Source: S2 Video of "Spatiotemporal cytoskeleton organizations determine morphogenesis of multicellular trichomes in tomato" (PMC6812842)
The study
The authors image actin filaments and microtubules in living trichomes (multicellular epidermal hairs) of tomato, cultivar Micro-Tom, at different developmental stages. They also examine mutants with abnormal trichomes and treat seedlings with drugs that disrupt either cytoskeleton.

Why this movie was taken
It is part of the basic description of actin behaviour over time, here in a trichome at the one-cell stage. The plant is stably transformed with 35S:Lifeact-eGFP; no mutation or drug is mentioned. Green is Lifeact-eGFP, which binds actin filaments. Single panel, confocal microscope. The caption gives 19 z-slices at 1 µm steps and 60 time points, but this file has 40 frames; whether each is a projection or a single slice is not stated. The printed clock runs from 00:00:00 to 00:09:21, so about 14 s per frame if evenly spaced. Scale bar 5 µm.

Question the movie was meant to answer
How are actin filaments arranged in different parts of the cell at this stage, and what, if anything, do they do over time?

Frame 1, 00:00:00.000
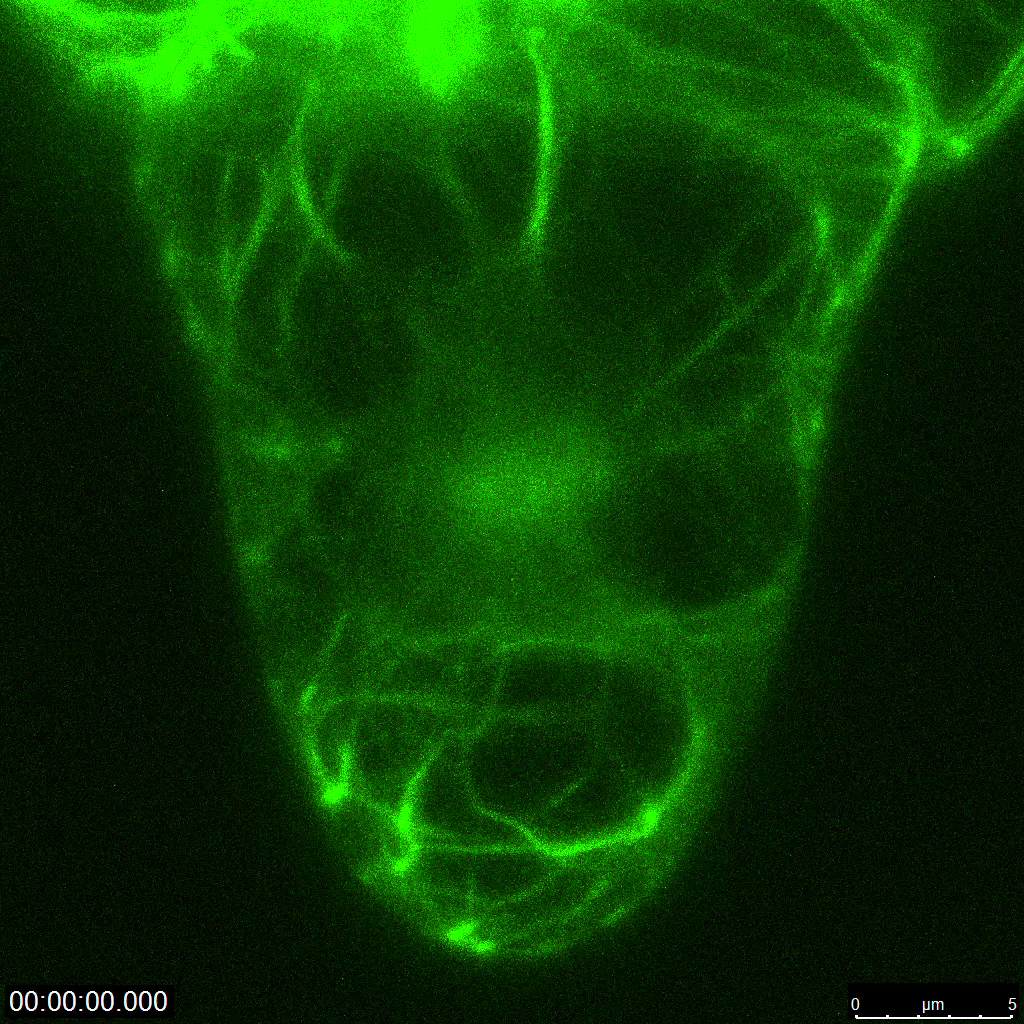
This young tomato trichome is a single epidermal cell bulging from the surface, its base joined to the epidermis and its rounded tip free. In plant cells generally, actin filaments, bundled by crosslinking proteins, act as tracks on which myosins carry organelles and secretory vesicles. They also support the cytoplasmic strands crossing the vacuole, while the pressurised wall yields to let the cell grow. Lifeact-eGFP reports where filaments are, and brighter cables probably contain more filaments; it does not show their polarity or flow. With no drug or mutation, the movie asks how this array differs along the cell and how stable it is over about nine minutes.

At the start, the actin is regionally organised. Toward the base and along the flanks, long cables run mostly lengthwise or obliquely. Nearer the tip, curved and transverse bundles form a basket around dark, filament-poor spaces, probably vacuole lobes, and meet at bright foci near the cortex. Finer filaments and a bright cortical patch occupy the apical dome, with no obvious actin-free zone. At mid-cell a diffuse glow, probably cytoplasm with some unbound reporter, surrounds a brighter bar about 5 by 2 µm lying across the cell axis. That core is flatter than a typical nucleus; it could be dense perinuclear actin or the start of a division structure. The very bright base may include overlapping epidermal cells. One frame cannot reveal growth or turnover.

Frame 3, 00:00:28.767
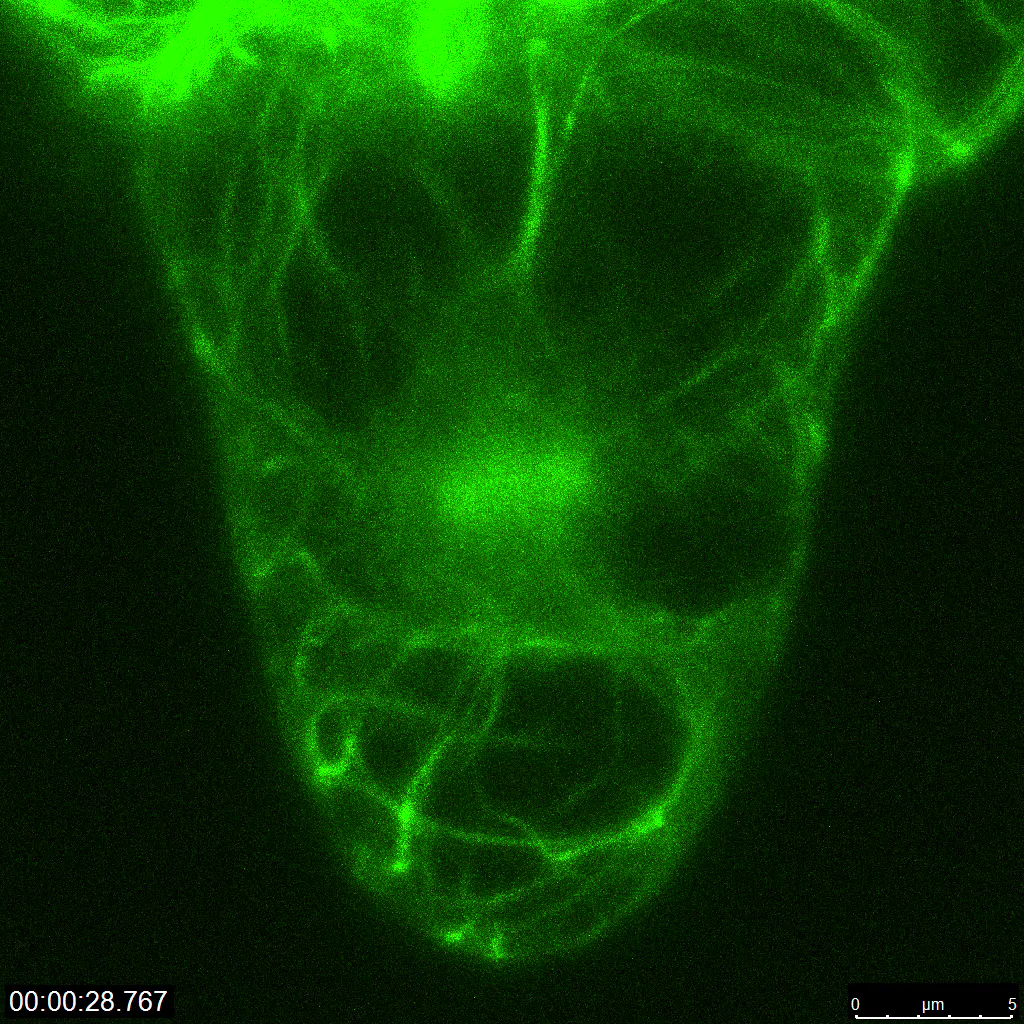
A flat, actin-rich bar across the middle of the cell is brightening and may be an early phragmoplast. In other plant cells, this array of actin and microtubules guides vesicles to the forming cell plate, and Lifeact gathers at the midzone once it forms [PMC4171706]. The bar gains nearly 40% in under 30 s, while its size, about 5 by 2 µm, hardly changes. Its flatness and its position across the cell axis fit a phragmoplast better than a nucleus filled with free reporter. The brightening alone is weaker evidence: the surrounding cytoplasm rises about 30% and the bundle just tipward about 20%, while a cable nearer the tip dims by about a quarter. The optical section is therefore probably settling deeper into the cell. No plate or daughter nuclei are visible here.

Around the band, the actin array remodels without losing its regional plan. The apical basket keeps its main junctions while a hooked bundle at the flank opens into a loop and the compact tip patch resolves into two foci. Toward the base, another cable appears beside the central one as a flank cable fades, through turnover, sliding or movement in depth.

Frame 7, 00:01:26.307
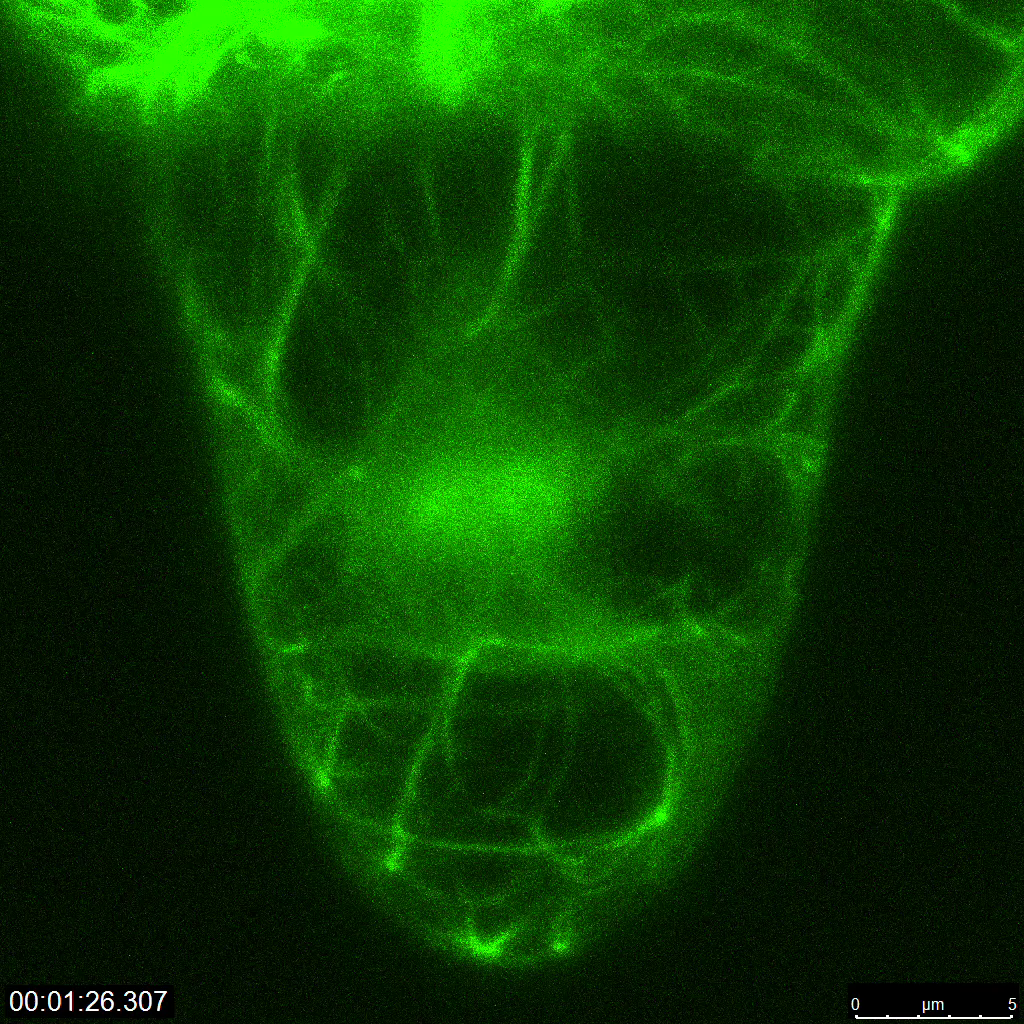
The cell is reorganising its actin mainly by gathering fine strands into thicker cables, while the anchor points hold. In the apical basket, several thin, roughly parallel strands converge within about 30 s into one straighter cable that links the cortical focus to the transverse bundle. This is probably zippering by crosslinkers, perhaps with myosin pulling out slack. Beside it, the flank loop opens and collapses into struts still attached to their bright focus, and the tip foci persist and splay. Toward the base, strands likewise consolidate into a strong flank cable. The central cable reaches about 2 µm closer to mid-cell as its basal part fades, which suggests sliding, though growth or movement in depth could look the same.

The mid-cell band holds its brightness, softens a little and drifts slightly tipward. It lengthens by only about 0.5 µm, as its edge advances toward one flank and the opposite edge draws back. That leaves defocused perinuclear cytoplasm plausible, but one minute is too short to exclude slow phragmoplast expansion.

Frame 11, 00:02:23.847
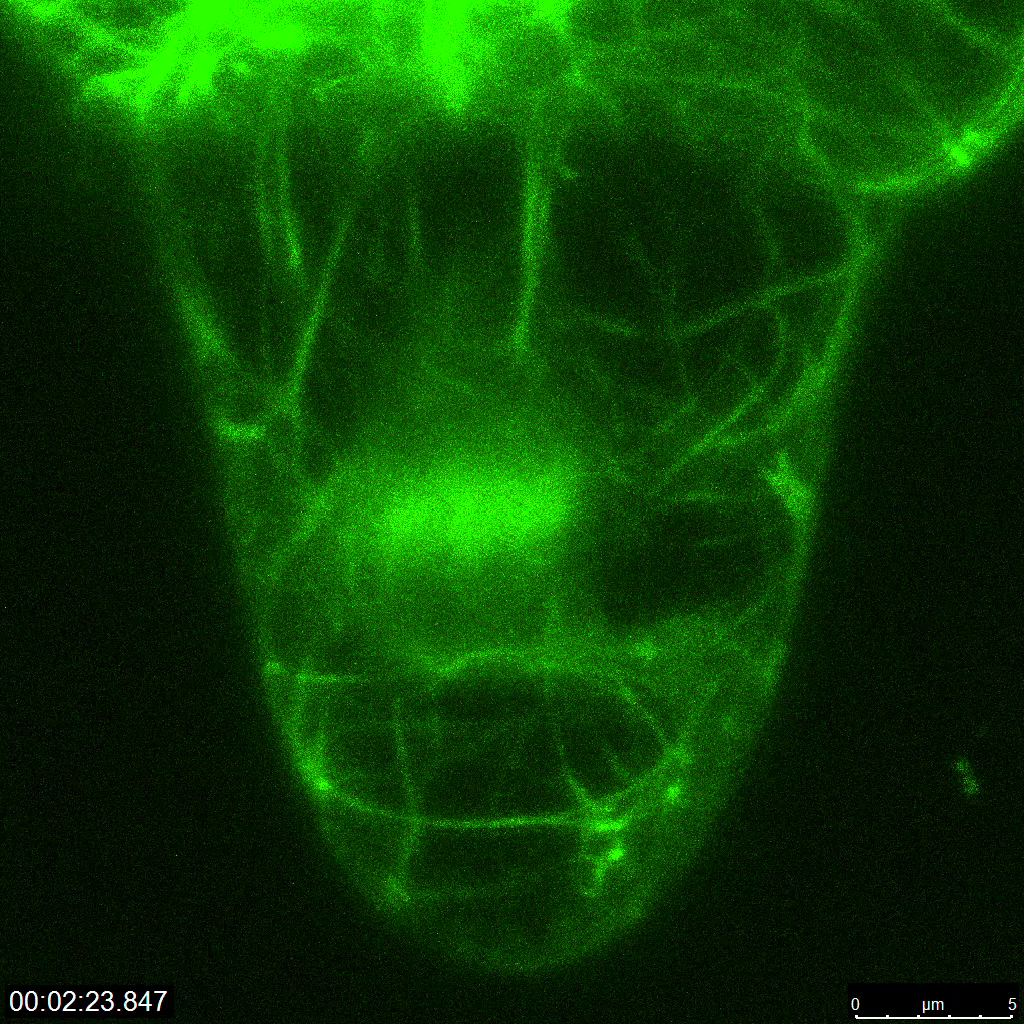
The apical actin array is sliding and being rewired, and its tip foci are not fixed anchors, as I had suggested. Most clearly between 1:40 and 2:09, the two foci leave the apex, converge and join the transverse cable up the flank, covering roughly 3 µm at about 0.1 µm/s. Their attached filaments travel with them, so myosin-driven sliding or tension is more likely than coincidental new assembly, although the slow speed does not identify the motor. The flank foci stay nearly in place, with the transverse cable strung between them.

Bundling is also reversible: the thick longitudinal cable in the basket thins steadily to a faint strand, probably through unbundling or severing. Toward the base, a loose oblique mesh appears along one flank, while the central cable straightens without advancing, giving no support for continued sliding there.

The mid-cell band blurs, then sharpens and looks about 1 µm wider. That revives the phragmoplast possibility, but such fluctuation could reflect focus.

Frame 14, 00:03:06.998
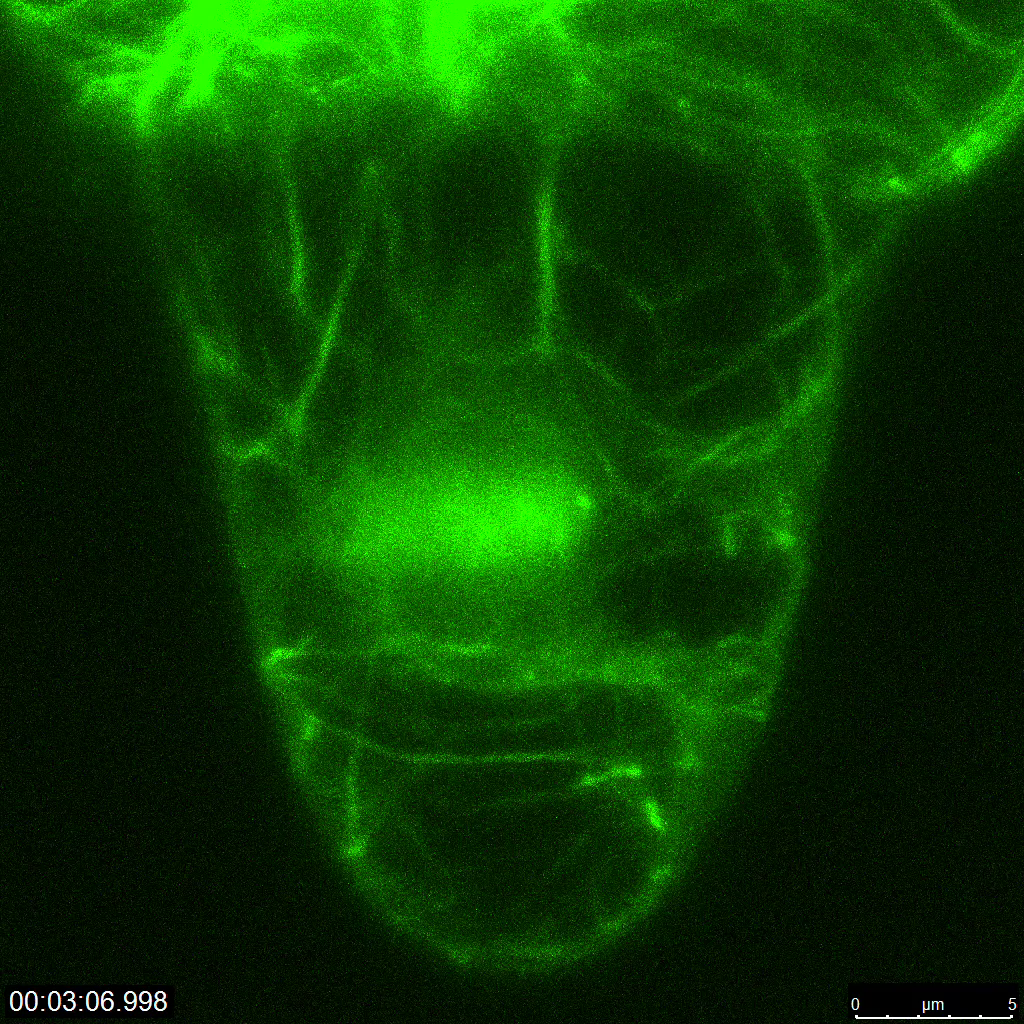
The apical actin array is moving away from the tip as a partly linked unit. The transverse cable travels about 2 µm toward mid-cell, slowing from roughly 0.06 to 0.03 µm/s, while the bundle nearer mid-cell holds its approximate level, so the gap between them narrows by about a third. Foci on both flanks shift the same way, so I was wrong to treat the flank foci as nearly stationary. Myosin pulling or a swelling vacuole lobe could drive this.

The links are selective: the merged tip focus splits into two short, stout bundles, one riding with the cable and the other moving separately along the flank. The apical dome is left with mainly thin filaments and a cortical rim.

Basal cables mostly keep their positions while the flank mesh thins, so large rearrangements are concentrated apically.

The mid-cell band lengthens by about 1 µm to nearly 8 µm at almost constant thickness, close to 3 µm. A disc growing at its margin would behave this way, so this favours a phragmoplast. It shows no plate or central clearing, however, and actin-rich perinuclear cytoplasm remains possible.

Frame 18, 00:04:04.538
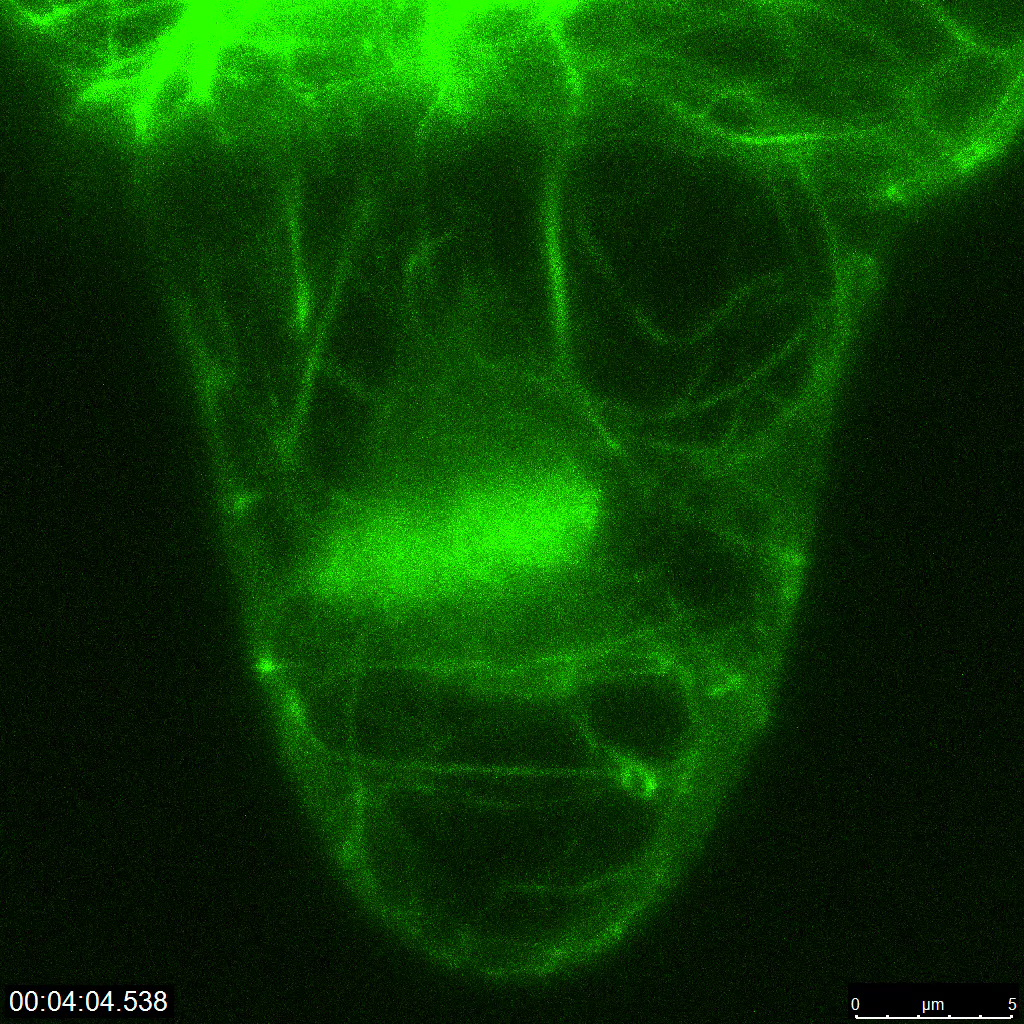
The mid-cell body is tilting. The band turns by about 10°, mostly between 3:21 and 3:50, its edge on one flank shifting tipward while the opposite edge rises slightly toward the base. On the dropping side, a cortical focus slides tipward about 1.5 µm at roughly 0.03 µm/s and the adjoining cable end follows, so actin tethers on that flank may pull the band, although streaming could carry both. The band lengthens to about 9 µm without thinning. This fits a growing phragmoplast being positioned, but a tethered perinuclear mass could tilt too.

In the apical basket, movement away from the tip has stopped and slightly reversed: the transverse cable straightens and thins while settling back about half a micrometre. Its two stout bundles converge and curl into a ring about 1 µm across, probably by myosin-driven buckling or crosslinking, while a new strand ties them to the bundle above.

Rearrangement is less apical than I said: the central basal cable now continues through an oblique strand toward the band's raised edge.

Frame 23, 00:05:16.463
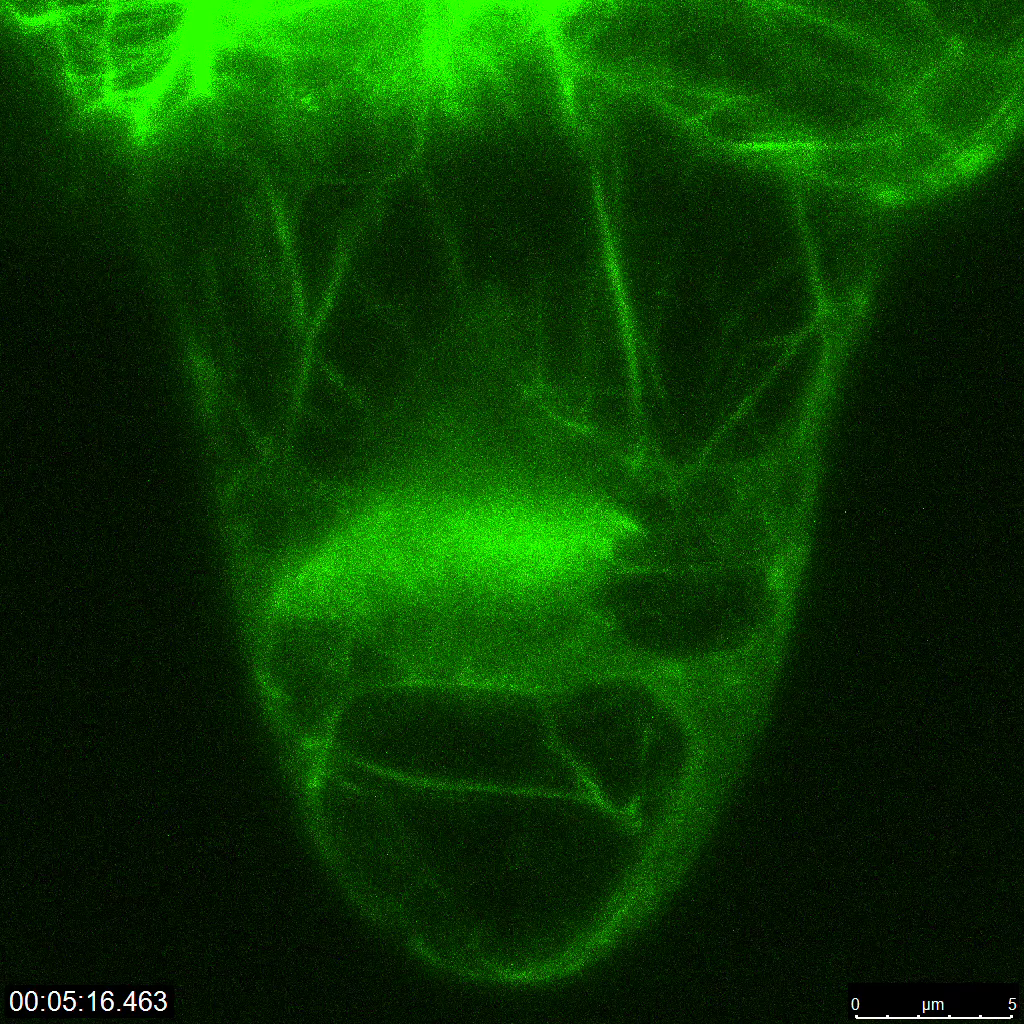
The mid-cell band is extending toward the cortex at both ends, now the strongest evidence here for an expanding phragmoplast. It grows from about 9 to 11.5 µm in 72 s and almost reaches one flank. Short, bright actin bundles appear at its edges, first on that flank, then on the opposite one. In other plant cells, a phragmoplast adds filaments at its margin as the cell plate grows outward. The band also arches, so it does not simply turn as a rigid unit. Its centre stays filled and no plate is visible; a filled centre does not argue against a phragmoplast, because actin also lies in its midzone [PMC4171706], but spreading perinuclear cytoplasm is not excluded.

Basally, the kinked central cable straightens while shifting sideways 1-2 µm, and meets a straight strand from the flank cortex near the band's edge. This suggests tension, possibly guiding that edge. Beside the band, loose mesh clears around a dark space, probably a vacuole lobe.

Apically, the small ring opens into a V still joined to the transverse cable, so that curl was transient.

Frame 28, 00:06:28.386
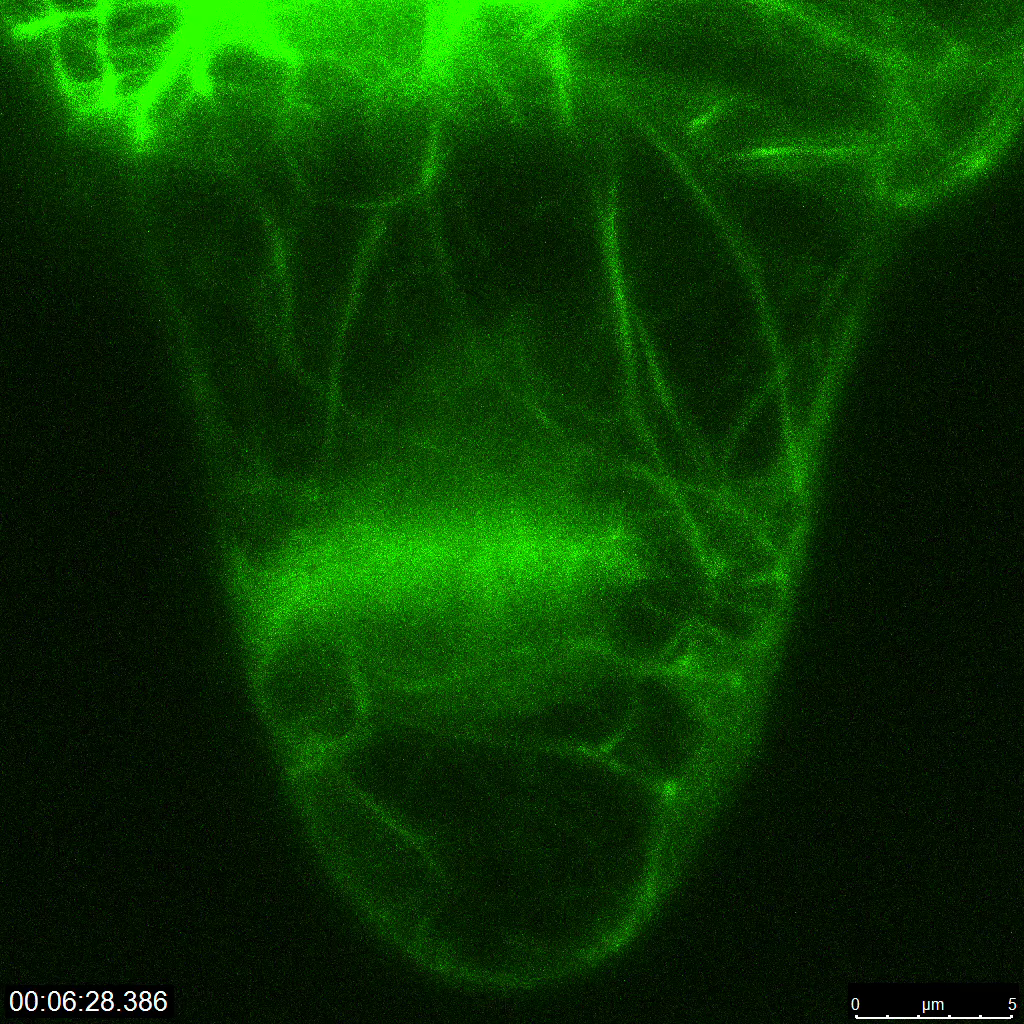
The mid-cell band now reaches the cortex on one flank, while its opposite edge stalls about 5 µm short, so growth has become one-sided. In other vacuolated plant cells, a phragmoplast can dock on one wall first and then grow across. This band dims by about a tenth, with its centre still filled and no visible plate, so perinuclear cytoplasm anchored to one flank is not excluded. A rounded dark space about 3 µm across, lined by actin and probably another vacuole lobe, forms on the tip side of the docked edge.

Actin fills the gap on the lagging side. A basal cable lengthens into it by 5:45, then short branched filaments invade the dark space, probably a vacuole lobe crossed by new cytoplasmic strands. In moss, actin filaments likewise span from the phragmoplast's leading edge to the cortex [PMC4171706], so these could tether or guide that edge.

Toward the base, the central cable forks, a long curved cable appears, and the opposite flank's strands bow as if slackening, so tension may be shifting.

Apically, the transverse cable moves about 1.5 µm toward mid-cell, squeezing the space between the bundles. It absorbs most of the V and joins a bright flank focus, probably a new cortical anchor.

